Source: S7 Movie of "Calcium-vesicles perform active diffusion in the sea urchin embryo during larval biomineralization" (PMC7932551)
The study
The authors use lattice light-sheet microscopy and automated 3D tracking to film calcium-bearing vesicles in skeleton-forming (skeletogenic) and ectodermal cells of live Lytechinus variegatus embryos at gastrula stage, in DMSO controls and with the receptor VEGFR inhibited.

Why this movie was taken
It is one of three example movies of embryos treated with the VEGFR inhibitor axitinib (150 nM), known from earlier work to block skeleton formation. Calcein (green) marks calcium; it was washed out 2-3 h before imaging, so newly taken-up calcium is not labelled. FM4-64 (white) marks cell membranes. The embryo is held in agarose. Single panel: a 3D volume, roughly 40 µm across, projected from a fixed viewpoint. The ectoderm is the embryo's outer cell layer; a large cluster of skeletogenic cells is at bottom left. The corner counter runs from 100 to 300, probably frame number. The paper's example datasets have 3.26-6.12 s between frames; this movie's exact interval is not given. No scale bar.

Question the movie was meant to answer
How do the cells and their calcium-labelled vesicles look and behave over time in 3D when VEGFR is inhibited?

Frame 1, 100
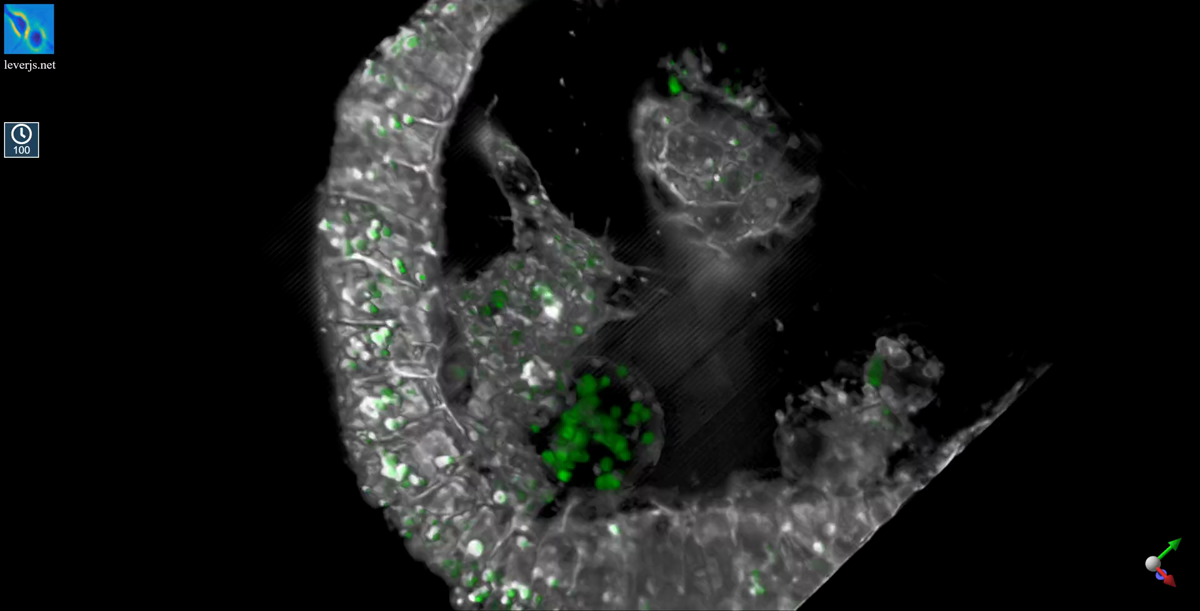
Skeletogenic cells sit in the blastocoel of this sea urchin gastrula, against the inner face of the ectoderm. In untreated embryos, ectodermal VEGF guides these cells; they fuse into a syncytium through filopodia and secrete mineral from vesicles into a membrane-bound compartment that starts as a three-armed spicule (PMC10994658, PMC12315553). Their calcium comes largely from endocytosed, seawater-like fluid, which epithelial cells also take in (PMC8704196). Axitinib blocks VEGFR signalling and so the skeleton; the movie asks how cells and vesicles behave when there is no spicule to build. Because calcein was washed out, it reports calcium taken up hours earlier, not new uptake.

The ectoderm is an intact epithelium, its tall cells outlined by FM4-64 and carrying many small calcein vesicles, so calcium storage is not unique to skeletogenic cells. The skeletogenic cluster keeps an arm and thin filopodia, so protrusions persist despite the inhibitor. It holds scattered calcein vesicles but no solid calcein-filled spicule, and no FM4-64-lined tube, which is how mineral added after the washout would show. This fits blocked spicule formation, although an untreated embryo before spicule onset could look similar. Beside it, a rounded cell of uncertain type is packed with large calcein vesicles and has little internal FM4-64 signal. Across the blastocoel, a second mesenchyme group carries a rounded, clear-centred cell ringed by FM4-64-lined vesicles, with one large calcein body. The rounded tissue between is probably part of the archenteron. Motion cannot be judged yet.

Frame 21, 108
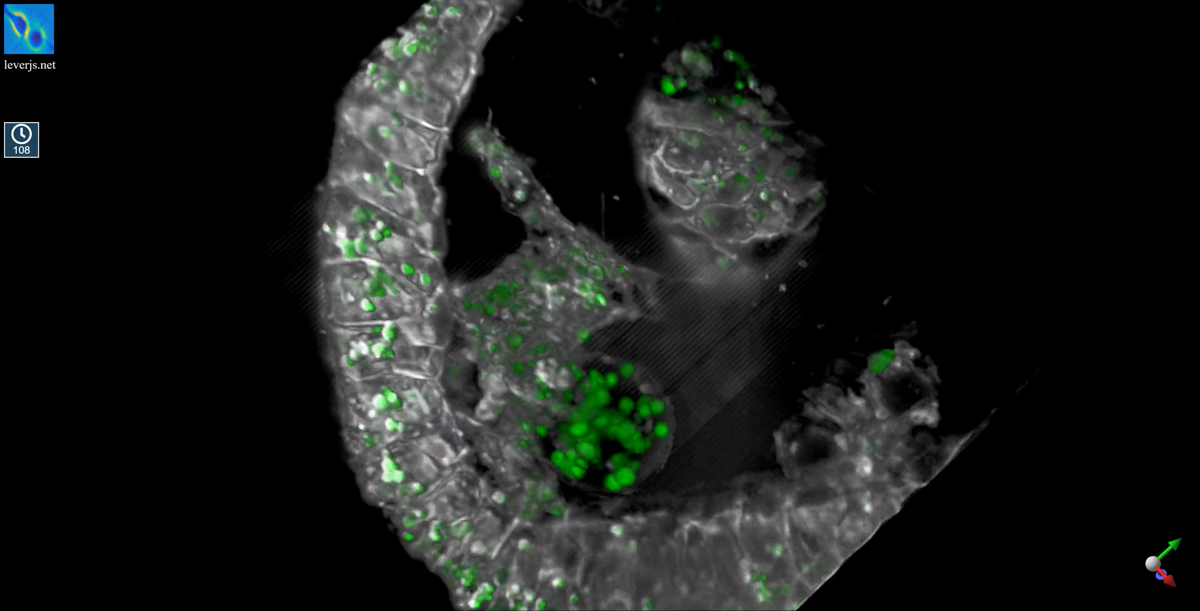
The skeletogenic cluster is actively remodelling its free edge despite VEGFR inhibition, so the drug has not stopped its protrusive machinery. Toward the archenteron, separate spiky filopodia give way to a thin membrane veil around a small opening, which then flattens into a tapered edge. A long, thin filopodium also now stands off the upper margin. Turnover this fast, probably well under a minute by the paper's frame intervals, suggests actin-driven extension and retraction, though actin is not labelled.

Calcein vesicles shift and regroup within the cluster, whereas most ectodermal vesicles stay near their starting positions. The rounded cell's large vesicles largely keep their arrangement, as if crowded or tethered. No calcein rod forms.

Calcein roughly doubles in brightness across all tissues while FM4-64 dips, so the extra vesicles seen in the cluster's arm reflect signal display rather than new uptake. At the last time point the archenteron and lower ectoderm jump together, so their changed outlines are embryo movement, not remodelling.

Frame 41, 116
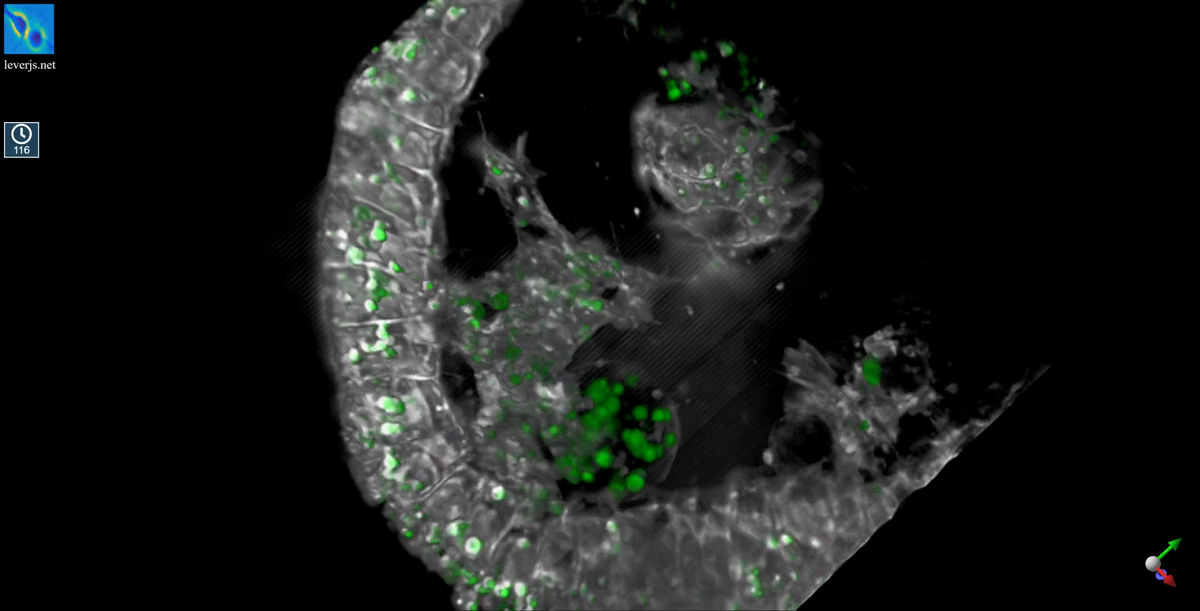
A second mesenchyme cell group, on the ectoderm away from the skeletogenic cluster, now shows the strongest protrusive activity. A ruffled stub pushes into the blastocoel as a pointed process, widens into a broad, ribbed membrane fan, then narrows and swings more upright with a fingered edge. At the paper's frame intervals this took roughly 25-50 s. The ribs suggest actin bundles within a lamella, though actin is unlabelled. Whether these cells are skeletogenic is unclear.

The cluster's arm also remodels: its blunt tip splits into several spikes, one long and thin, as if sampling its surroundings. Such probing continues with VEGFR inhibited, so what the drug removes is more likely guidance or mineralization than motility itself.

One larger, dim calcein body in the cluster near the ectoderm, already there at clock 100, is clear again, and a second becomes visible beside it, either by vesicle movement or fusion, or by drift through the volume. The rounded cell's vesicles mostly keep their neighbours, supporting crowding or tethering. No calcein rod forms.

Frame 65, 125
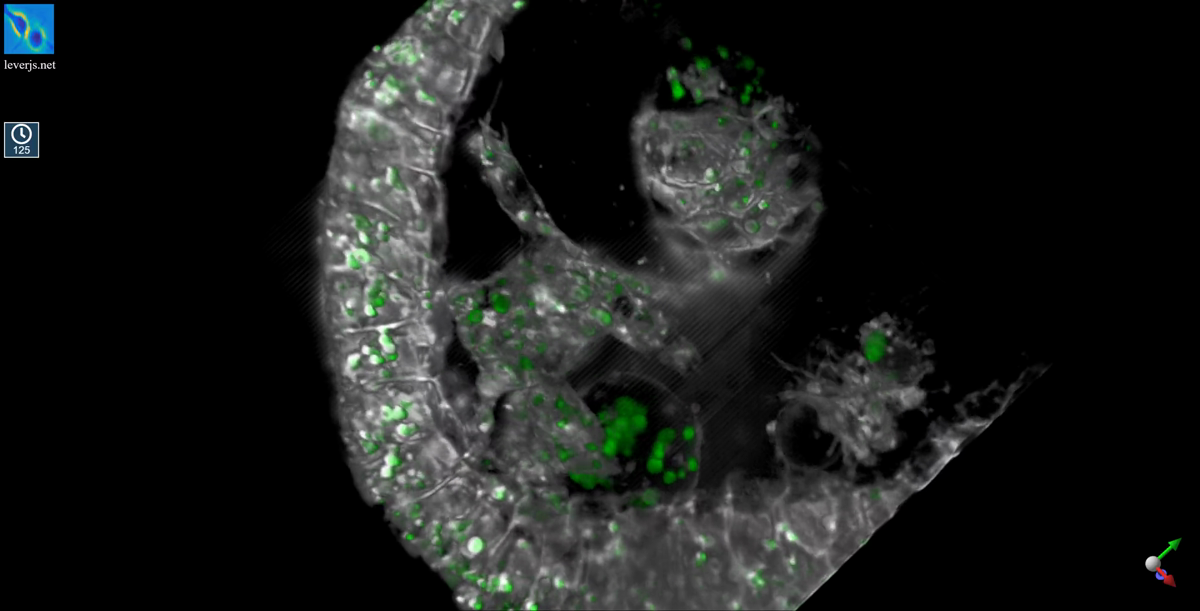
The skeletogenic cluster is reshaping its body as well as its edges. A notch deepens next to the rounded cell, leaving a distinct lower lobe that bulges against or over that cell. Toward the archenteron, the blunt margin draws out into a narrow, vesicle-bearing process, while the arm becomes slimmer and keeps a fine filopodium at its tip. In the second mesenchyme group the broad fan breaks up into ribs and spikes. At the paper's frame intervals this took roughly 30-55 s, so cortical contraction and actin-driven extension probably both contribute under VEGFR inhibition.

The rounded cell's calcein vesicles separate into a central clump and a row along its far margin, leaving its upper part almost empty. This weakens my earlier suggestion of tethering: they may move as groups within a fluid interior. Rotation, drift through the volume or cover by the lobe could also contribute, since the cell's outline appears wider and more complete. Calcein vesicles elsewhere remain scattered, and no rod forms.

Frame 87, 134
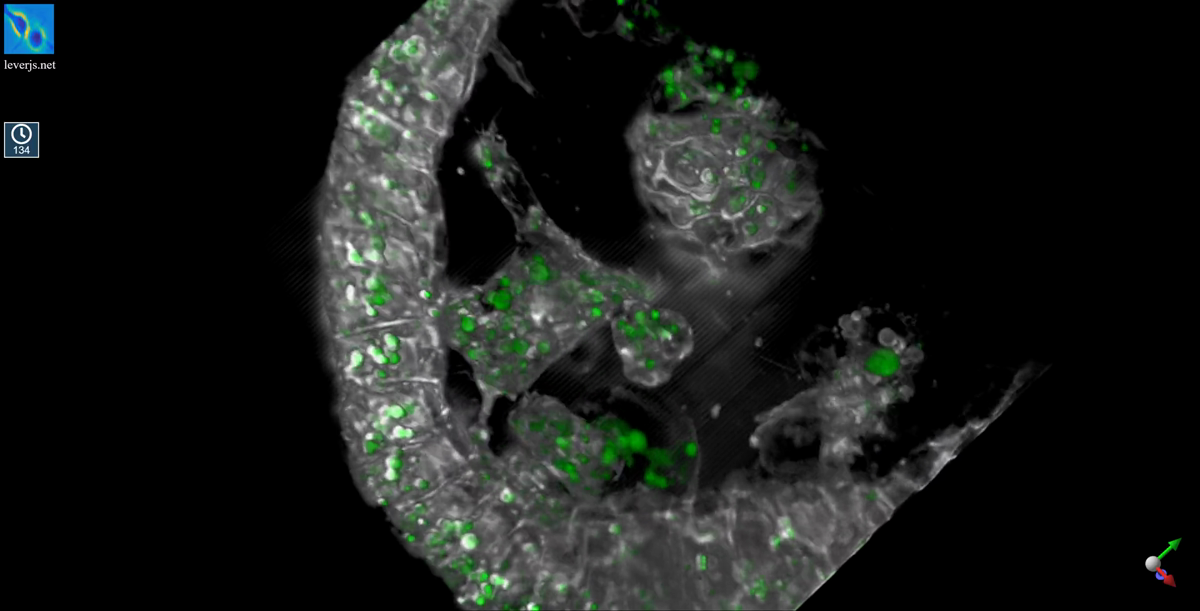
A vesicle-bearing body beside the skeletogenic cluster contracts from a smooth, blunt finger into a rounded knob. FM4-64 draws a complete outline around it, including the side facing the cluster, with only thin strands at the contact. It is therefore probably a separate cell pressed against the cluster, or a lobe joined by a hidden bridge, rather than a simple extension of the cluster's margin. At the paper's frame intervals this took roughly 30-55 s. The smooth outline suggests cytoplasm pushed in under pressure and then gathered by cortical contraction, rather than filopodial growth. Below, the notch opens into a gap, leaving a thin strand from the cluster's lower corner, so what I called its lower lobe is probably a separate cell or only narrowly connected.

That lobe extends a ragged edge among the rounded cell's calcein vesicles, whose two groups now form a nearly continuous chain, supporting movement within a fluid interior. The second mesenchyme group loses its ribbed fan, while a new process projects from the upper ectoderm's inner face.

Calcein dims and then brightens in every tissue at once, with FM4-64 shifting the opposite way, so the knob's apparent filling need not mean transport. No rod forms.

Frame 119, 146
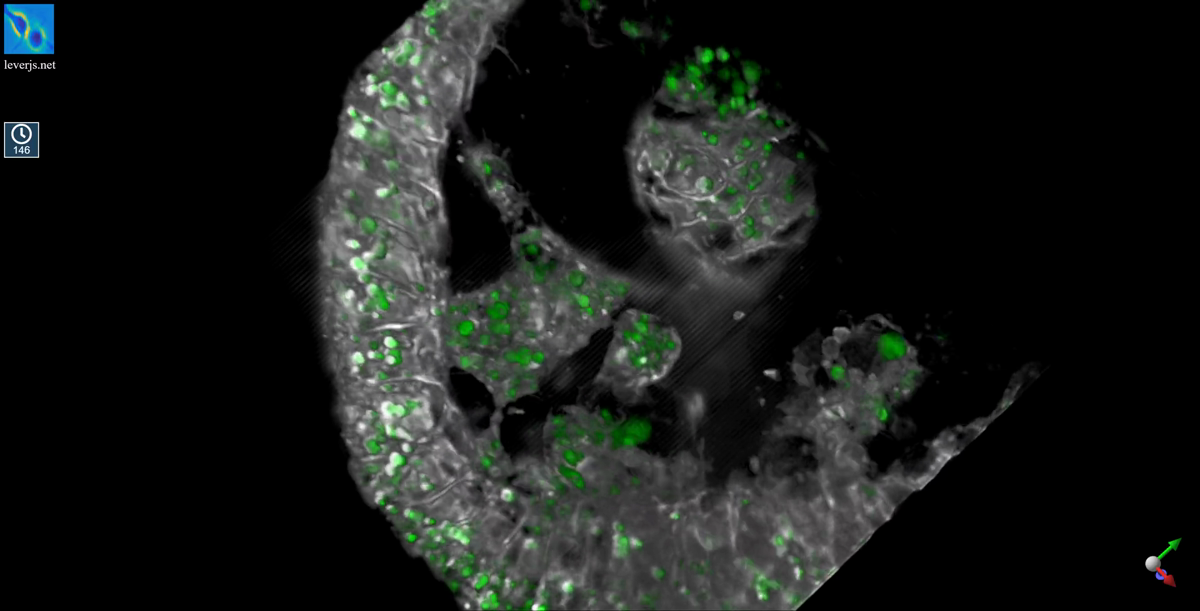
The skeletogenic cluster keeps a long-lived attachment while its other extensions reshape. The thin strand from its lower corner to the ectoderm branches and thins but holds, probably a tether under tension. The arm behaves differently: it narrows, sprouts short side spikes, then becomes ragged as larger calcein vesicles appear at its base. The wedge between knob and cluster widens, but the knob's top stays against the cluster's tip, so contact persists at one point. FM4-64 also concentrates in a patch within the knob, possibly endocytosed membrane.

The rounded cell loses its far outline and outer vesicles, and its remaining large vesicles gather into one blurred clump beside the lobe, as a pale, membrane-labelled mass spreads from the ectoderm's inner face. That mass may cover the cell in this projection, or the cell may be leaving the volume. Neither means vesicle loss, and both weaken my inference of a fluid interior. In the second mesenchyme group, the arched sheet collapses into ruffles. Its clear-centred cell shows its hollow plainly again as its large calcein body shifts to the rim, so the hollow is long-lived rather than a newly formed vacuole. No calcein rod forms, so all this motility continues without visible skeleton assembly.

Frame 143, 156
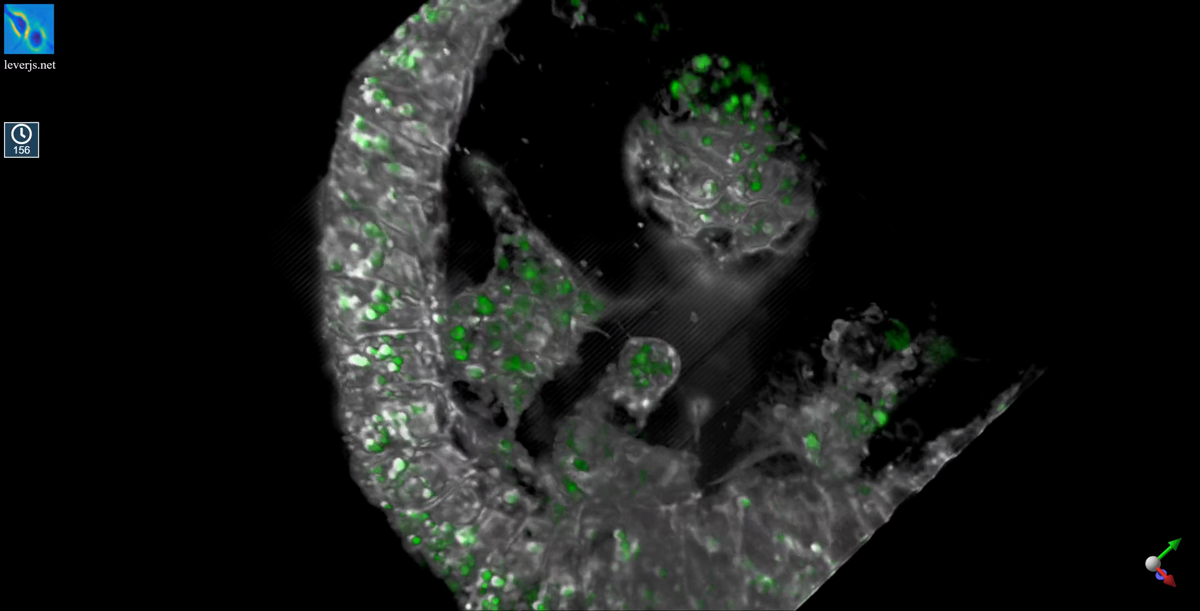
The knob beside the skeletogenic cluster shifts its attachment from the cluster to the tissue near the ectoderm. First its lower edge puts out a thin, looped membrane, which swells into a clear, rounded sac almost empty of calcein vesicles. The sac then meets the tissue below and loses its separate outline, while the knob rounds up with its vesicles gathered centrally and FM4-64 puncta around its rim. At the paper's frame intervals this took roughly 30-60 s. A vesicle-free, smooth sac suggests a pressure-driven bleb, though a curved lamella is possible; whether it fused with the tissue or only overlaps it is unclear.

The knob keeps touching the cluster's tip until near the end. Then a real gap opens, bridged by fine filaments, probably retraction fibres left by a separating contact.

The packed cell's last clump of large calcein vesicles fades as the pale tissue near the ectoderm grows over it, more likely hidden or out of the volume than emptied. In the second mesenchyme group a thin, curved process spreads along the ectoderm, and calcein vesicles become easier to see in its body. No calcein rod forms.

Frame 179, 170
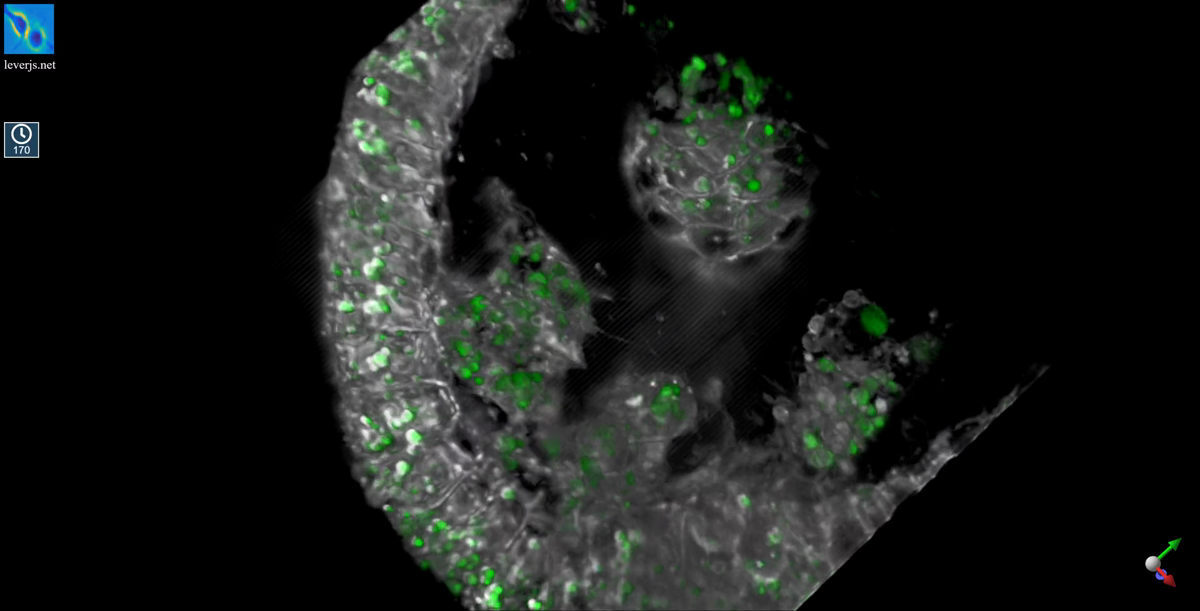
The knob settles onto the tissue near the ectoderm while staying apart from the skeletogenic cluster. Its narrow, lobed base broadens until knob and tissue form one smooth-sided dome, while its calcein vesicles stay clumped at the free end beside a few bright FM4-64 bodies. At the paper's frame intervals this took roughly 45-85 s. Spreading adhesion with the cortex drawing the cell down would explain it; fusion remains possible, but the vesicles do not visibly disperse into the tissue, so cytoplasmic mixing is not shown.

The cluster's pointed process toward the archenteron holds its shape for most of the interval, then retracts late, leaving a serrated edge with fine filaments, probably retraction fibres. Its arm becomes shorter and broader.

The second mesenchyme group withdraws its ribbed fan and loses its long process along the ectoderm, becoming a compact column with calcein vesicles along its outer side. The clear-centred cell still sits at its top with its ring of FM4-64-lined vesicles. Between the group and the knob, a thin stalk widens into a veil-like sheet. Retraction thus dominates here, though protrusion continues, and no calcein rod forms.

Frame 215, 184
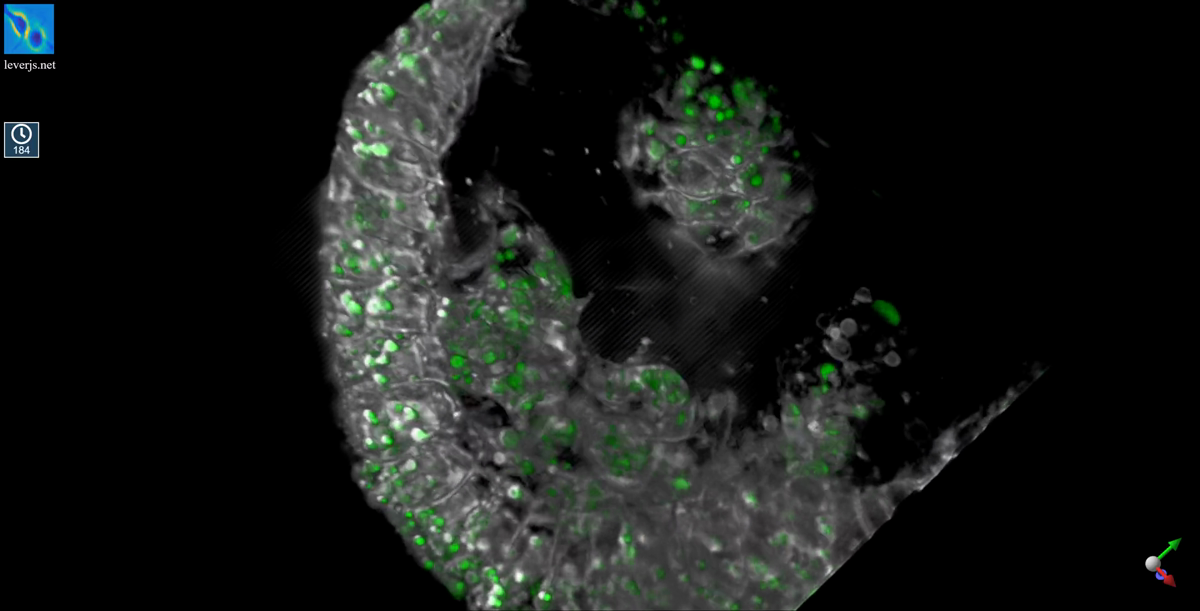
The knob reattaches to the skeletogenic cluster. It first rounds up over a second membrane-outlined body, then flattens and widens sideways until its edge meets the cluster's lower flank, closing the gap with a smooth, concave margin. At the paper's frame intervals this took roughly 45-85 s. FM4-64 still marks curved boundaries between the knob and the body below, which favours adhesion between separate compartments over fusion, and the knob's calcein vesicles stay grouped even as they spread along its top. Contact-seeking therefore persists with VEGFR inhibited.

The second mesenchyme group loosens as its column becomes ragged. At its top, the clear-centred cell loses much of the membrane between its rim vesicles, which now stand apart as rounded, nearly calcein-free bodies, while its large calcein body flattens against the rim. This cell has carried such vesicles from the start, so they need not be fresh blebs. A degenerating cell or a vacuolated mesenchyme type would both fit, and drift through the volume may contribute.

A curved band also appears between the cluster's arm and the ectoderm, probably a new process or fold. No calcein rod forms.

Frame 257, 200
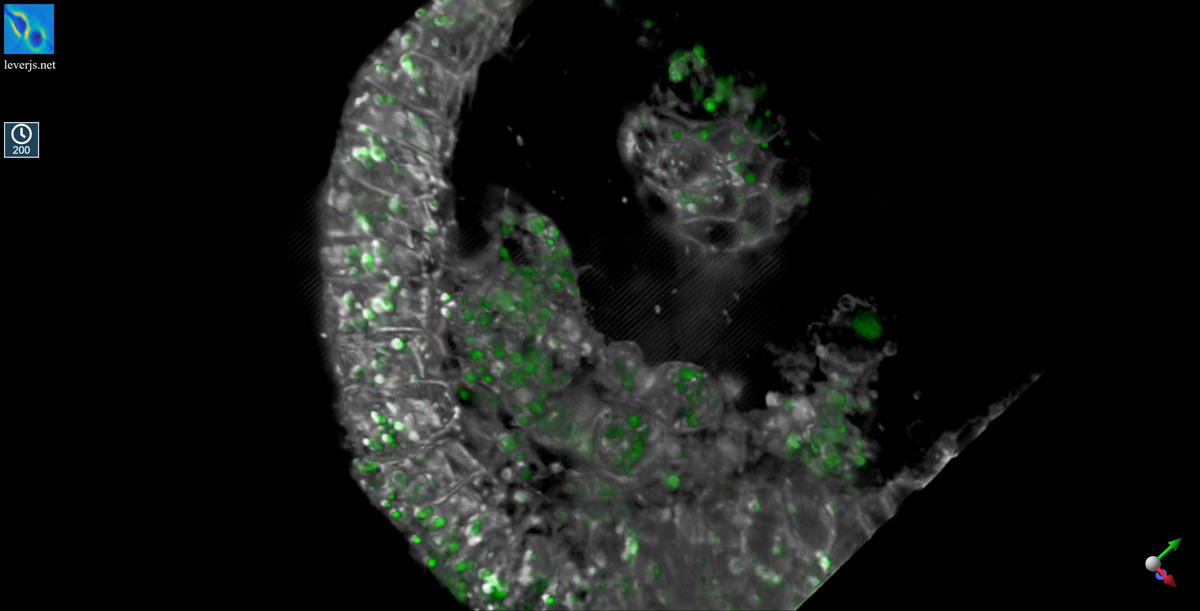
The knob beside the skeletogenic cluster keeps its new contact but splits its outline into two lobes. It first lies flat against the cluster's flank, its vesicles mostly at the far end. Its near end then swells quickly into a smooth, rounded bulge with few calcein vesicles, and a cleft deepens between the two ends. More vesicles later appear in the bulge. At the paper's frame intervals this took roughly 50-100 s. Pressure-driven blebbing followed by cytoplasmic inflow is probable; a second cell emerging from behind is possible. A curved FM4-64 boundary still sets the cluster of vesicles below apart, which again argues against wholesale fusion.

On the knob's other side, a ribbed fan merges into a veil, then gives way to rounded blebs, so contractile and actin-driven protrusion probably alternate here. The cluster's spike toward the archenteron retracts.

The second mesenchyme group's large calcein body rounds up again and moves back inward, while new hollow-looking outlines in the archenteron probably reflect drift. No calcein rod forms.

